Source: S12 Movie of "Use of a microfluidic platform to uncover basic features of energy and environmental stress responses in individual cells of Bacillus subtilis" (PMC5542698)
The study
The authors grow Bacillus subtilis in narrow microfluidic side channels under constant medium flow, add a stressor, and follow activity of the general stress-response sigma factor σB in single-cell lineages over many generations. They compare stressors, doses and strains with different stress-sensing (stressosome) proteins.

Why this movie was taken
It is one of a set in which strains making only one of the four RsbR paralogs get the same ethanol stress. Here the strain (MTC1765) has only RsbRC (rsbRA, rsbRB, rsbRD and ytvA deleted; cells immotile). Single panel, GFP channel, greyscale: the PrsbV-mNeonGreen reporter, brighter with more σB-dependent expression. Eight vertical channels are shown, mother cells at the bottom, feeding/waste channel toward the top. The clock is hours:minutes, 00:00 to 25:40, one image every 10 min, about 37°C. A "+ 2% ethanol" label appears when ethanol is introduced and ethanol then stays in the medium. No scale bar.

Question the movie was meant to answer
Does reporter brightness in these cells change after ethanol is added, and if so, when, how much, for how long, and how alike are the cells?

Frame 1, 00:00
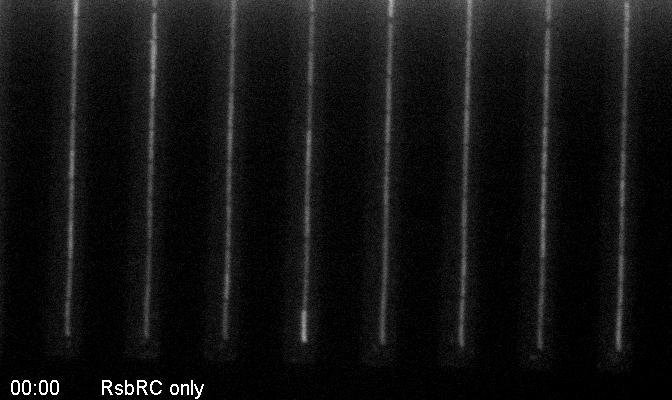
These Bacillus subtilis cells are unstressed, and their general stress response is almost silent. Each channel holds a single-file lineage: the mother cell sits at the closed end, while its descendants grow and push one another toward the flowing medium.

From other work, the anti-sigma factor RsbW holds σB inactive in such cells. The stressosome, built from RsbR-type sensors and RsbS, traps the kinase RsbT. Environmental stress frees RsbT to activate the phosphatase RsbU, which dephosphorylates RsbV; RsbV then captures RsbW and releases σB. Because σB drives its own rsbV-rsbW-sigB operon, PrsbV-mNeonGreen reports its activity, with a delay for synthesis and folding. The protein is probably lost mainly by dilution through growth, so brightness reflects recent production against growth rate. With RsbRC as the only sensor paralog, the experiment asks what response to ethanol this one protein supports.

No ethanol has been added yet, and the reporter is dim and fairly even along all eight lineages, consistent with low basal expression plus some autofluorescence. The mother cell in the fourth channel is clearly brighter than its neighbours, and a few cells elsewhere slightly so. That cell probably had a spontaneous σB pulse, or grew slowly and retained reporter; one frame cannot separate these.

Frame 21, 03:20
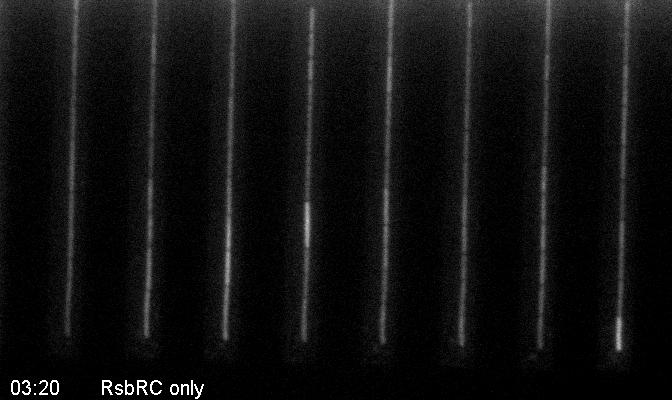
The unstressed lineages are firing brief, isolated bursts of σB activity, then diluting away the reporter they made. In the fourth channel, the bright mother cell becomes a stretch about 2.4 times longer by 00:30. By 01:10 a fainter glow covers much of the lineage, and by 01:40 it is near baseline. This argues against slow growth as the cause: the cells double about every 24 minutes, and the fading fits dilution among the bright cell's descendants after production stopped.

Other single cells brighten at different times: strongly in the fifth and seventh channels at 01:40, in the third at 02:10, and now in the fourth again and at the closed end of the eighth. Neighbours in the same medium stay dim, so a shared change in the environment is unlikely. Chance fluctuations in the RsbT–RsbU or RsbV–RsbW balance, amplified by σB's autoregulation, probably trigger these pulses. Ethanol is still absent, so any response must be judged against this sporadic background.

The closed end of the eighth channel empties between 02:00 and 02:20 and is refilled by 02:50. End cells there either lysed or pulled away, so the bright end cell at 03:20 may not be the original mother.

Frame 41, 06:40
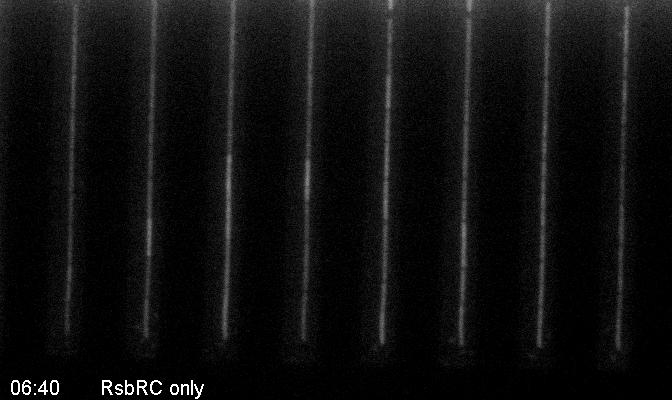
The unstressed cells keep firing isolated σB pulses, and fast growth erases each one. The bright mother cell in the eighth channel becomes a stretch about 2.4 times longer and fainter by 03:50, and the lineage is near baseline by 04:30. In the fifth channel, a bright cell at 04:30 is carried toward the flow and becomes a dimmer stretch, again about 2.4 times longer, by 05:00. Both fit a doubling time near 23 minutes, supporting dilution after production falls.

The fifth lineage brightens repeatedly, with its mother cell bright again at 05:00. One lineage cannot show whether this is inherited bias, perhaps in Rsb protein levels, or chance. Pulses in the seventh channel at 05:00 and the third at 06:10 remain unsynchronised.

The first lineage loses its whole closed-end family. A bright mother cell at 03:50 grows into a bright block by 04:20, and by 04:30 that block is gone while the dim cells beyond it remain close to where they were. Those dim cells grow back to the closed end by 05:00. The bright cells probably lysed, without any ethanol, and the new end cell is a more distant relative. At 06:40 all lineages are dim with a few weak stretches: a stable but noisy baseline.

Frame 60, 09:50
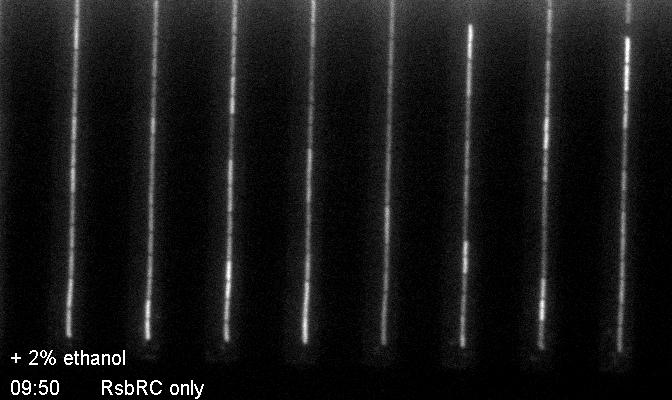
The RsbRC-only cells now respond to ethanol across the population, so this single sensor paralog is enough to support σB activation. Until 08:50 the lineages stayed near baseline with weak, scattered pulses. Ethanol is present from 09:00. By 09:20 most cells are only slightly brighter, but a cell beside the third lineage's mother is much brighter; its closed-end relatives were already a little bright at 08:50, so this may be a chance pulse that ethanol boosted. By 09:50, 50 minutes into ethanol, typical brightness has nearly doubled and almost all lineages have risen, the fifth least.

This near-simultaneous rise, unlike the earlier isolated pulses, points to a shared trigger: probably RsbT release, leading through RsbU and RsbV to free σB. Cells lacking RsbU show no rise at the same time in the companion movie, which supports that route. Slower growth contributes little so far, because the doubling time lengthens only from about 24 to 27 minutes while the brightest cells reach about four times the typical unstressed level. Production must have increased.

The response is uneven. Very bright cells sit beside dim relatives, at both closed and open ends, so ethanol access along the channel does not explain the differences. Cell-to-cell differences in Rsb proteins, amplified by autoregulation, may. Whether this is a peak is not yet clear.

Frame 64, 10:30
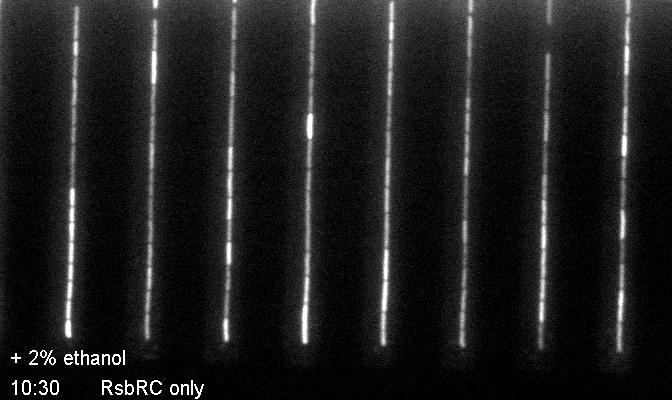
The RsbRC-only population is still strengthening its response 90 minutes after ethanol appeared, so 09:50 was not the peak. The fifth lineage was late rather than weak: it brightened from near the closed end after 10:00.

Cells are growing through this activation. In the first channel, the bright stretch at the closed end nearly doubles in length between 10:00 and 10:30 while becoming much brighter. Production must therefore be outrunning dilution, which argues against slow growth as the main cause. A doubling time of 31 to 33 minutes, against about 24 before, shows that growth has slowed since ethanol arrived.

Timing differs between cells. One cell in the fourth channel brightens sharply by 10:10 and intensifies beside dim relatives, while the second channel's mother cell fades from its 09:50 level. The first channel's bright block probably comprises close relatives that inherited a similar Rsb state. Sustained ethanol thus seems to raise the chance or size of σB pulses, rather than holding every cell at one level.

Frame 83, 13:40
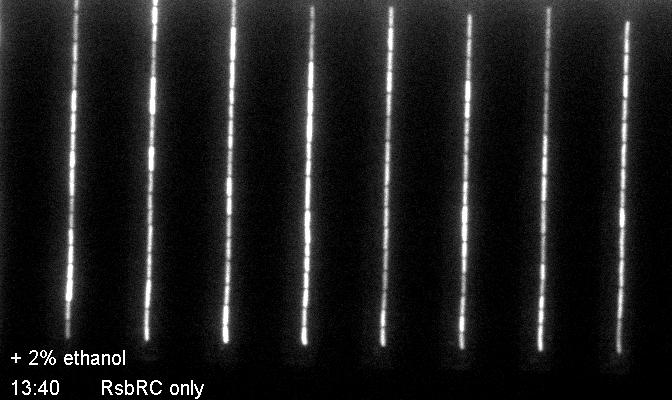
The RsbRC-only cells keep their σB response going more than four and a half hours after ethanol arrived. Average brightness climbs until about 11:10 and then holds near that level. Wild-type cells behave differently: in the companion movie their shared burst peaks at about 10:10 to 10:20 and has largely subsided by 11:10. The same contrast, a transient wild-type response against a slower, repeated RsbRC-only one, is reported in later work [PMC9765535]. At 35 to 40 minutes per doubling, reporter made by 10:30 would by now be diluted about 30-fold, so the brightness still present must reflect continued synthesis.

The fourth lineage shows this directly: its bright closed-end cells at 12:40 grow about threefold by 13:40 and stay bright, implying a doubling time near 39 minutes.

Individual cells still rise and fall. An intense stretch in the fifth lineage at 11:00 is carried out of the channel, still bright, soon after 12:00, leaving dimmer relatives behind. The sixth lineage stays dim until its mother cell brightens at about 11:00; brighter cells then spread outward until most of the lineage glows by 13:40. This suggests a heritable but temporary state, probably set by Rsb protein levels. In the seventh lineage, the dim closed-end cells vanish between 12:10 and 12:20, probably by lysis, and bright relatives take over the end. RsbRC stressosomes may keep releasing RsbT without adapting, while noise sets each cell's output.

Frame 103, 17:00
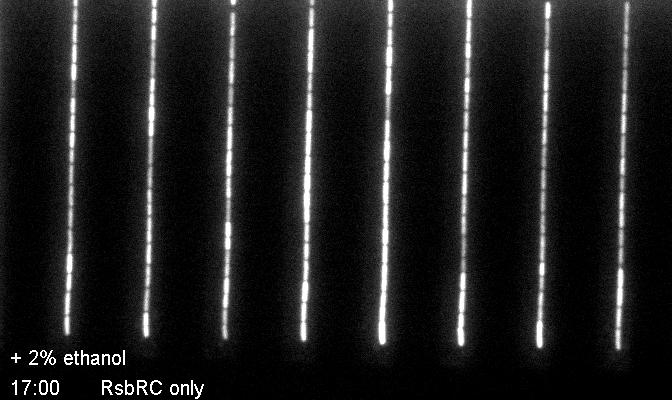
The RsbRC-only population is holding its σB response eight hours after ethanol arrived, while individual lineages keep rising and falling out of step. All eight remain well above their pre-ethanol baseline. Growth since 13:40, about five doublings at roughly 40 minutes each, would have diluted older reporter about 30-fold, so synthesis must be continuing.

The fifth lineage is only moderately bright until its closed-end cells surge by 15:50. Those bright cells have about doubled in length by 16:30 and are still intense, so production keeps pace with growth. The fourth lineage does the same from 14:10, but its closed end has eased by 16:30.

Dim mother cells are not permanently adapted: those in the first and eighth lineages brighten by 15:20, while the third's fades by 17:00. This supports a heritable but reversible state, probably noise in Rsb protein levels amplified by σB autoregulation, acting on persistent RsbT release.

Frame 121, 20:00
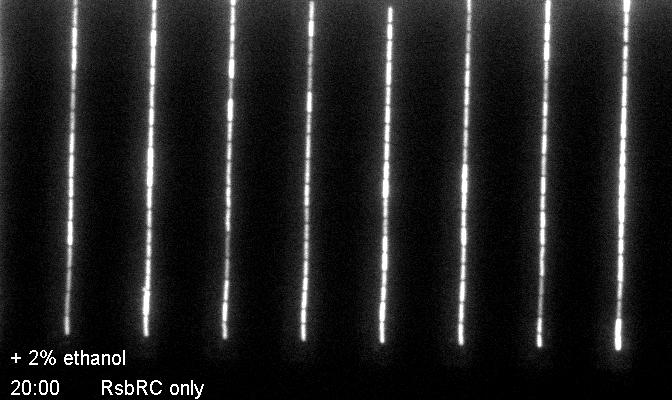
The RsbRC-only cells still show no adaptation 11 hours after ethanol arrived; they sustain the response through overlapping σB pulses rather than steady output. In the seventh lineage, a moderately bright cell at 17:00 becomes intensely bright by 17:30, while close relatives on both sides stay dimmer. By 18:00 it forms a stretch about 1.7 times longer, carried toward the flow and still bright, so production has kept pace with growth.

That lengthening implies a doubling time near 40 minutes. Reporter present at 17:00 would be diluted about 20-fold by 20:00, so synthesis continues.

Individual mother cells repeat pulses: the sixth's is bright at 17:30, dim at 18:30 and bright again by 19:00. The fifth closed end, intense until about 18:20, fades by 19:00, and the first is dim by 20:00. The eighth lineage's closed-end cell vanishes between 19:20 and 19:30, probably by lysis; its neighbour takes the closed end and is intensely bright by 20:00. Persistent RsbT release probably keeps cells prone to pulses, with autoregulation amplifying fluctuations in Rsb proteins.

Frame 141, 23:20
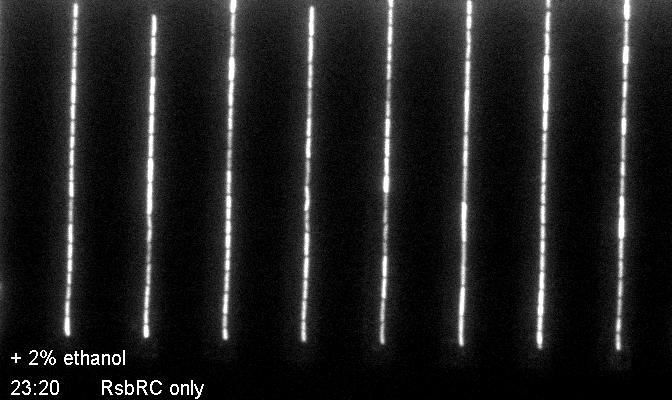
The RsbRC-only cells are still sustaining their σB response about 14 hours after ethanol arrived, with pulses turning over in individual lineages and no sign of population-wide shutdown. At a doubling time near 45 minutes, reporter present at 20:00 would be diluted roughly 20-fold by now, so synthesis must be continuing.

The eighth lineage's intense mother cell becomes a closed-end stretch about 1.6 times longer by 20:30 and threefold longer by 21:10, still bright; its mother cell is dim by 23:20. Its relatives thus kept producing reporter while growing, then production fell. Because the cells now double in about 45 minutes rather than 24, slower dilution alone could raise brightness about twofold over the unstressed state, so brightness partly reflects growth rate.

The fifth lineage is intense along much of its length at 20:30 but largely subdued by 22:50. The seventh lineage's closed end is bright by 20:40, dim at 22:00 to 23:00 and recovering at 23:20, while the sixth's brightens about an hour later, by 21:40, and eases by 23:20. These opposite changes under the same ethanol exposure again favour internal fluctuations acting on persistent RsbT release.

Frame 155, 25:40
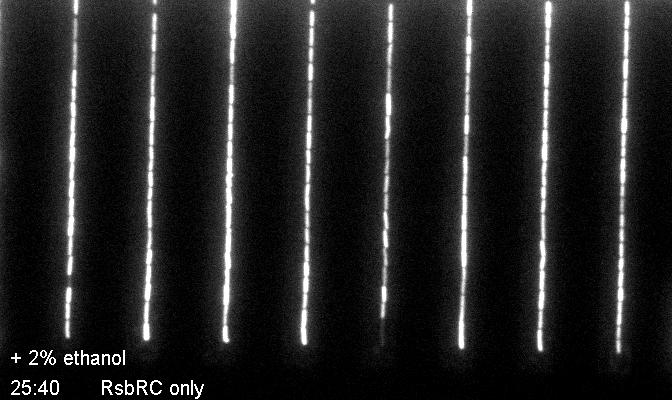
The RsbRC-only cells are still holding a heterogeneous σB response at the end of the movie, more than 16 hours after ethanol arrived. Seven lineages remain well above baseline, and the third has brightened along most of its length. At a doubling time of 45 to 50 minutes, growth since 23:20 would dilute older reporter roughly eightfold, so synthesis continues.

The fifth lineage stays the most patchy, although its average is also well above the unstressed level. Its closed-end cells, bright at 25:20, lose most of their signal by 25:30 and are only a faint trace, still in place, at 25:40. Dilution cannot remove that much reporter so quickly and the cells have not moved away, so they probably lysed or leaked their contents. In the first lineage, a short bright cell at 25:30 is replaced at 25:40 by a gap of its own length with a faint residue, while the cells on both sides remain. This is probably a second death, although separation of neighbouring cells could also leave a gap.

RsbRC alone thus supports a rapid, sustained response to ethanol without evident adaptation, but with unsynchronised output, probably because persistent RsbT release is filtered through noisy Rsb protein levels.

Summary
*Bacillus subtilis* with RsbRC as its only RsbR-type sensor keeps σB nearly silent without stress, then holds it active for as long as ethanol is present. From 00:00 to 08:50, single cells fired brief, unsynchronised pulses, which fast growth (doubling about 24 minutes) diluted away. Ethanol appeared at 09:00. Nearly all lineages were brighter by 09:50, the average rose until about 11:10, and all lineages stayed above baseline to 25:40, the fifth being patchiest. Bright cells kept growing without losing signal, so synthesis continued against dilution.

From other work, stressosomes release RsbT, which activates RsbU; dephosphorylated RsbV then draws RsbW off σB. RsbRC stressosomes probably keep releasing RsbT in ethanol, while fluctuating Rsb proteins and σB autoregulation make individual cells rise and fall out of step. The movie shows only the reporter, so these upstream steps are inferred; cells lacking RsbU barely brighten in the companion movie, which supports them.

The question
Yes: brightness begins to rise within about 20 minutes of ethanol, nearly doubles by 50 minutes (compare 08:50, 09:20 and 09:50), levels off after about two hours, and persists more than 16 hours (13:40, 20:00, 25:40). Cells agree that they respond but differ in timing and level; bright and dim relatives sit side by side, and closed-end cells fade and reactivate.

The movie answers "when" and "how long" clearly, at least to its end, and "how alike" qualitatively. "How much" is answered only as a lower limit: average brightness rises at least threefold, but the brightest cells saturate the display, and slower growth could account for up to about twofold by the end. Wild-type cells given the same ethanol make one shared burst, peaking at 10:10 to 10:20 and largely over by 11:10. Later work also found a slower, repeated, unsynchronised ethanol response in RsbRC-only cells and a transient one in wild type [PMC9765535].

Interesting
Bright states span contiguous relatives: the fourth lineage's closed-end cells stayed bright while growing about threefold (12:40 to 13:40). Daughters may inherit an Rsb balance that favours σB. I am fairly confident of the clustering, less of the cause, since stable reporter is inherited too. Measure promoter activity from growth-corrected single-cell traces, and test sister correlations with tagged RsbV or RsbW.

Growth slows progressively in ethanol, from about 24 minutes per doubling to 31 by 10:10, about 40 from 13:00 and 45 to 50 at the end; all lineages agree. RsbU-deleted cells, with almost no response, slow only to about 30 to 33 minutes. Ethanol itself may explain part of the slowing and prolonged σB activity the rest, but these are separate experiments and wild-type cells also slow late, so confidence is low. Compare sigB-null and RsbRC-only cells side by side, using a constitutive marker.

Cells disappear abruptly, usually at the closed end: in the first lineage at 04:30, the seventh at 12:20, the eighth at 19:30 and the fifth at 25:30. The first of these came before ethanol, and the eighth lineage also left its closed end at 02:10, so ethanol or σB need not be the cause. Lysis is likely where bright cells vanish in place; confidence is moderate. It also means that the closed-end cell is not one continuous mother. Phase contrast with propidium iodide would test this, and earlier σB traces would show whether output predicts death.

